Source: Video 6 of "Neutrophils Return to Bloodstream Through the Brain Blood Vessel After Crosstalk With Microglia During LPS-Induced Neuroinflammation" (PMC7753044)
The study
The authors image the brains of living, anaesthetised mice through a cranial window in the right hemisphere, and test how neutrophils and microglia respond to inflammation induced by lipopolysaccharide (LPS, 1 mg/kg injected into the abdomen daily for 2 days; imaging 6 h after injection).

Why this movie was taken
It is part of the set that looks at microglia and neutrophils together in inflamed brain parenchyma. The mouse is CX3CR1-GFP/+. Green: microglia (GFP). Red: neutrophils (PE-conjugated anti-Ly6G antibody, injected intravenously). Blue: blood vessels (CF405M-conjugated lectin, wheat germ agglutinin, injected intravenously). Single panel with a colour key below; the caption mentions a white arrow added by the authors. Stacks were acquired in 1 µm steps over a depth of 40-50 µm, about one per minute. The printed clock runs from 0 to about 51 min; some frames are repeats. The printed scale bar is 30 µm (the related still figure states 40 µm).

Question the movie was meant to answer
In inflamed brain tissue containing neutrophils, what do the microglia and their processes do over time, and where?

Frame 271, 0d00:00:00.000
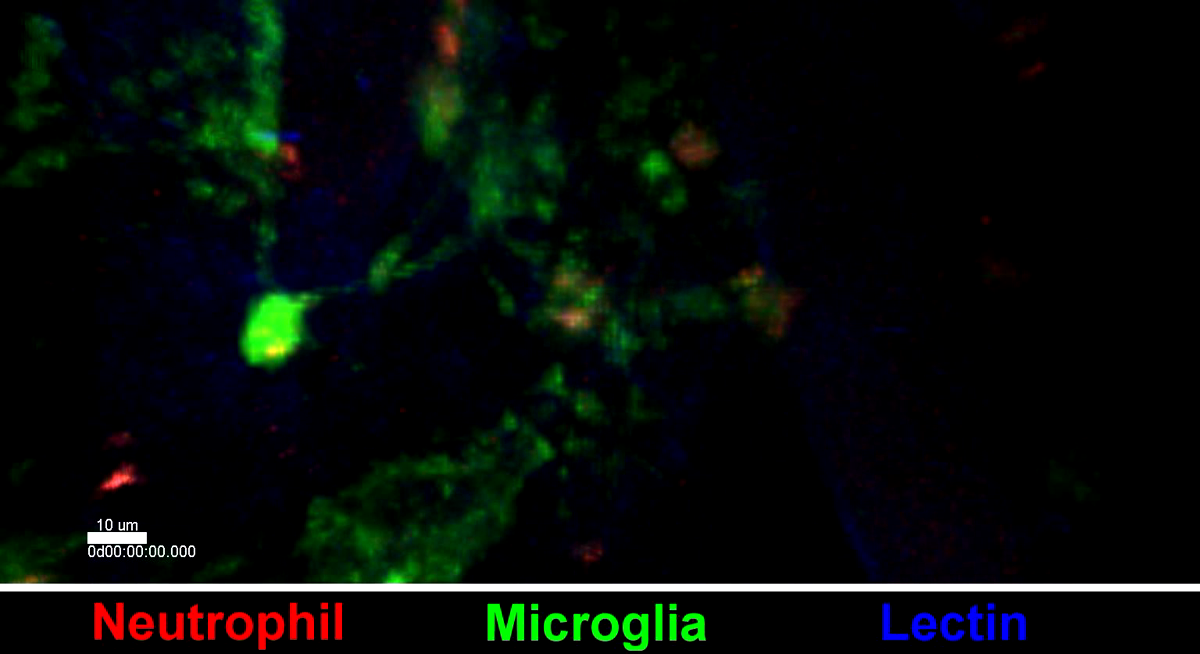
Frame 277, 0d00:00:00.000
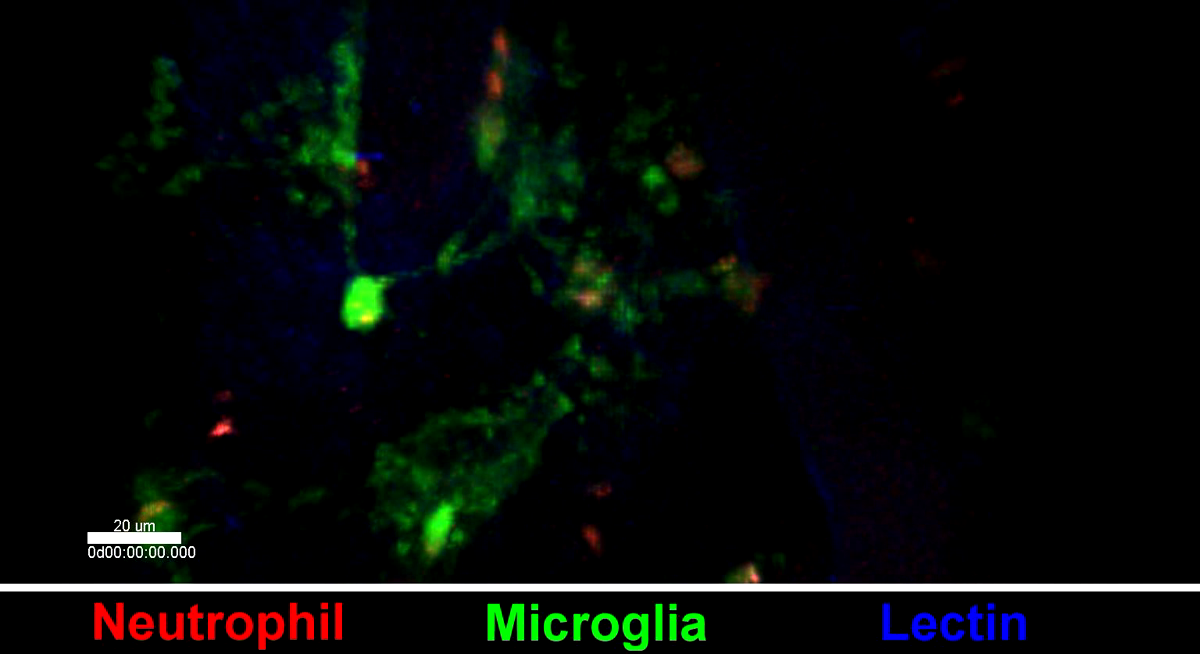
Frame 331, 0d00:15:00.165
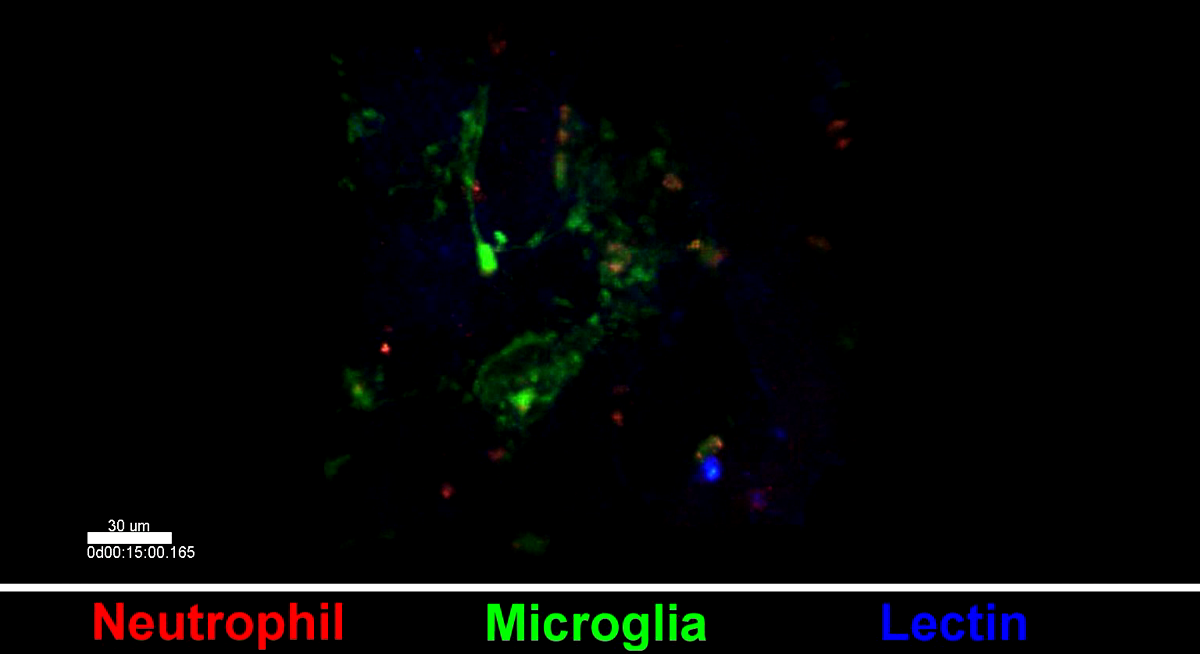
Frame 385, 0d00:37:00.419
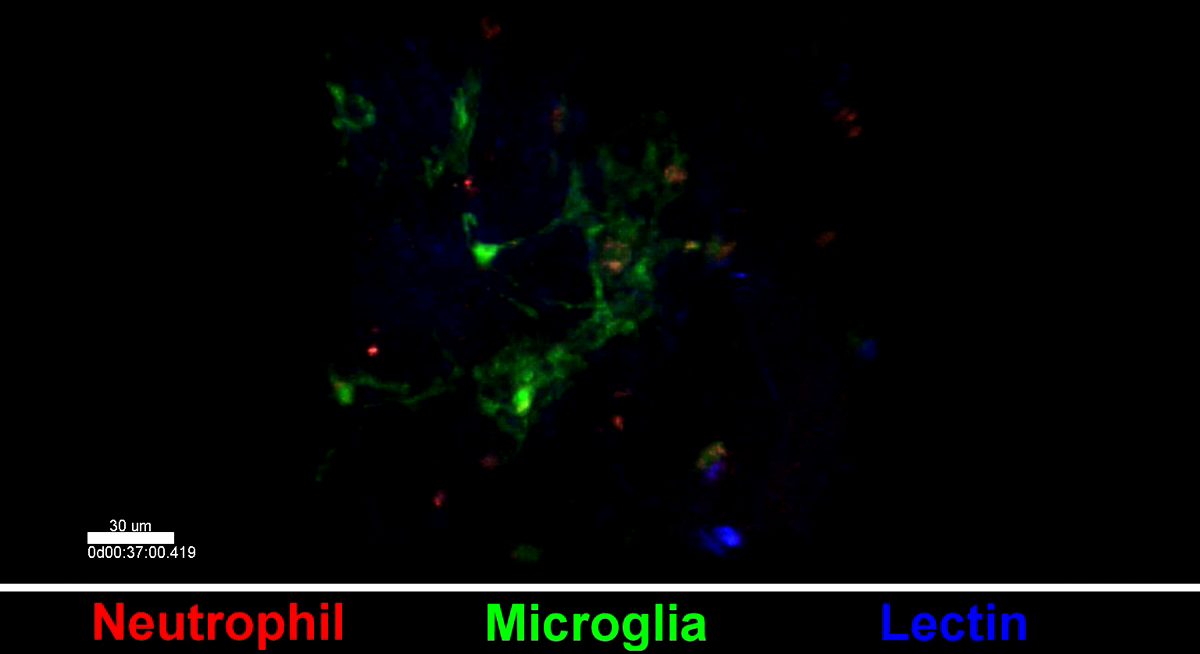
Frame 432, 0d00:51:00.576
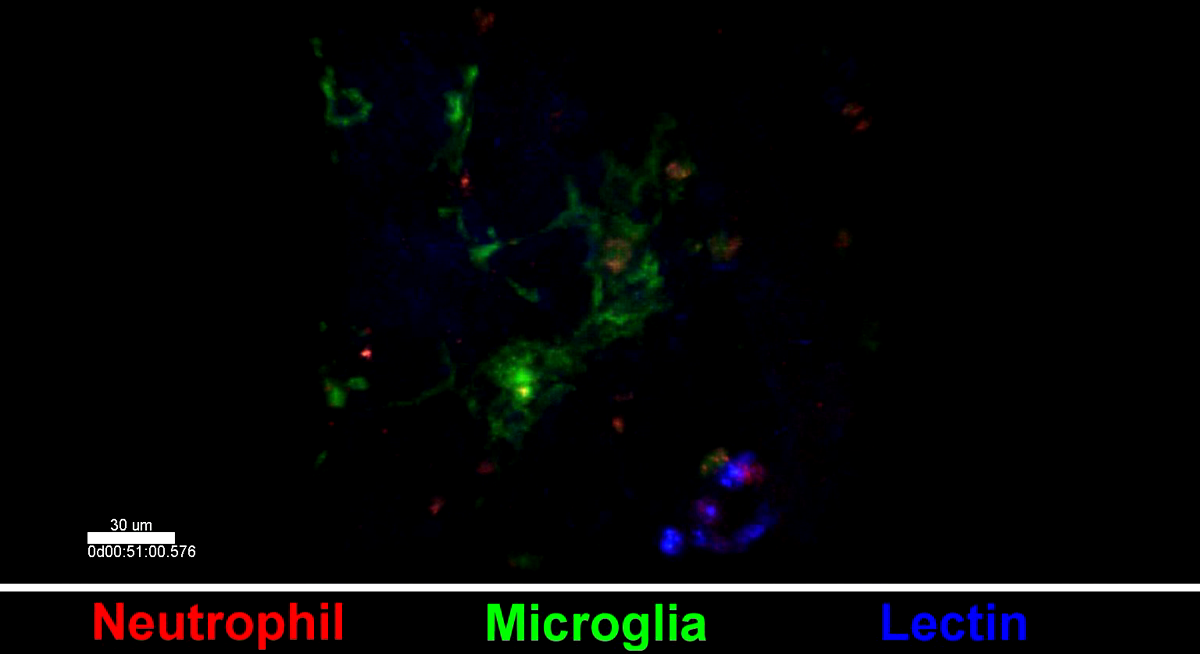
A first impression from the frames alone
A beaded microglial strand becomes a stable closed loop around something unlabelled. Seen: at 0-1 min the GFP is a wavy, beaded strand. By 6-11 min a small triangular node sits on it, and by 15-16 min it is a ring with a stem. The ring persists to 51 min at about 12 µm across, with a thicker, brighter rim and a more angular outline. No Ly6G lies inside, and lectin-channel signal inside looks like the tissue haze. Known from other work: microglial branches can form ball-shaped phagocytic pouches, and can rest on neuronal somata or capillaries. Inference: this could be a second wrapping event, formed before the arrowed patch is enclosed, on a target that is not a labelled neutrophil. If so, wrapping in this tissue is not neutrophil-specific. A chance overlap of branches at different depths, near the edge of the volume, remains possible.

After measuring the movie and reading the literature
Brain immune cell branch closes a lasting loop
In one event in one inflamed mouse brain, the tip of a microglial branch forked, curled into a small ring within about three minutes and stayed closed in every later image (38 minutes), with no labelled neutrophil or clear vessel signal inside; what it surrounds, if anything, is unknown.

What cannot be tested comes first. There is no z-stack, no label for a target, and no usable control panel, so whether this loop is closed in depth, holds anything, or depends on LPS stays open.

The observation holds, for one loop in one movie. At the left edge of the field, away from the neutrophil contact the authors point to, the GFP is first a beaded strand with a compact node. At 9-11 min a sprout leaves the node and forks; at 12-13 min its arms curl together; then there is a ring on a stem. A closed hole is found in 0 of the first 12 time points and 39 of the next 39. The lumen widens from 2.5 to 5.9 um in four minutes, then stays mostly at 5-7 um. No Ly6G signal lies inside; lectin is mostly at haze level, with two readings about 2 s.d. high.

Two artefacts matter. Axial drift is real here: landmark spacing grows 8%, a soma fades and a red strand disappears. But spacing and haze texture are steady when the loop closes, so I infer real process motion; later growth may partly be drift. Overlap in projection is harder to dismiss. Among other GFP-rich sites, 0 of 83 in looser regions keep a hole for 38 min, but 3 of 224 in dense branches do. The loop stands apart from dense branches and its closing is followed, which favours true curling, at about 60%.

In Video 5 a ring at a process tip opens and closes several times within 20 min. Ring-making by tips therefore recurs in 1 of 3 movies opened; the long-lasting form recurs in none.

The first reader suggested a second wrapping event on something other than a labelled neutrophil. Only the first half is supported. The centre could be a dying cell, a neuronal or astrocyte body, a weakly labelled capillary, an unlabelled leukocyte, or plain neuropil. It did not shrink, so phagocytosis was not seen.

The paper does not mention the loop, and Figure 3C is cropped to exclude it. The kind of event is known: activated microglia in slices make frequent cups averaging 8.5 min, and branches form pouches around apoptotic cells after the same LPS dose. That microglia engulf more than neutrophils is therefore not new. What remains is one followed closure in living inflamed brain, lasting at least 38 min.

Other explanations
1) Branches at different depths overlapping in projection: about 25%. For: no depth data, edge of volume, and 3 of 224 dense-branch centres give equally lasting holes. Against: 0 of 83 centres in looser regions do; the sprout is followed curling shut; 39 of 39 closed. 2) Axial drift bringing in an existing ring: about 10%. For: the movie does drift or swell later (+8% spacing; soma area 865 to 480 px; red-strand area 1429 to 144 px; strand below the loop 160 to 0 px), and the red-strand decline begins early (1429 to 911 px by 11 min). Against: loop onset falls in the steady stretch and the sprout precedes the ring. Later brightening and enlargement may partly be drift. 3) Within active enclosure: a process lying around a neuronal or astrocyte body or a poorly labelled capillary, without phagocytosis, about 25%. For: 5-7 um lumen, no shrinking; microglia enwrap vessels after LPS. Against capillary: no lectin rim, though lectin is weak here. 4) Within active enclosure: empty exploratory cup, about 15-20%. For: Video 5. Against: published cups average 5.6-8.5 min, although a few were very slow to retract. 5) Unlabelled neutrophil or other leukocyte inside: about 10%, untestable. (3-5 overlap the 60%; the remaining few per cent is unassigned.)

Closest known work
Nearest: PMC7250868 (opened by passages). Two-photon imaging of CX3CR1-GFP spinal cord slices: cups extend from processes as claw-like structures that appear to grab neuropil, 3.1 per 30 min per control cell and 15 per activated cell, mean duration 5.6 and 8.5 min, a few very slow to retract. Same: cup at a process, minutes to form, no labelled target needed. Differs: slice, nerve injury, shorter average life. PMC4881984 (opened by passages): terminal or en passant branches form closed pouches around apoptotic cells, also after systemic LPS 1 mg/kg, clearance under 1.5 h. Differs: fixed hippocampus, target identified by nuclear label. These already show that microglial engulfment under LPS is not limited to neutrophils. PMC6513908 (opened): microglia engulf leukocytes in stroke. PMC10217139 (opened): microglial processes enwrap vessels after LPS. PMC8525634 (opened): no usable match. PMC9674339, PMC4553390: abstracts only, zebrafish engulfment of dying neurons. Left as new: one followed closure in living LPS-inflamed brain, lasting at least 38 min.

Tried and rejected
Fixed thresholds (15-30) found holes in only some frames because rendered rims are dim; a threshold sweep replaced them, with the 12 early minutes as negative control, then 307 other centres as a chance-overlap control. That control weakened the claim: lasting holes exist in dense branches. Polar fits before 12 min were not used (no ring). Drift was tested by landmark spacing and haze correlation; it is late, not at onset. Video 3 regional shifts are nearly uniform, so the source of the +8% in Video 6 (view perspective with axial motion, or local swelling) is unresolved. Video 3 as a wider view of the loop failed: coarse, and apparently a different recording since vessel cells differ at matched minutes. Honeycomb-type microglia around surface astrocytes were considered from memory; no open paper found to test it.

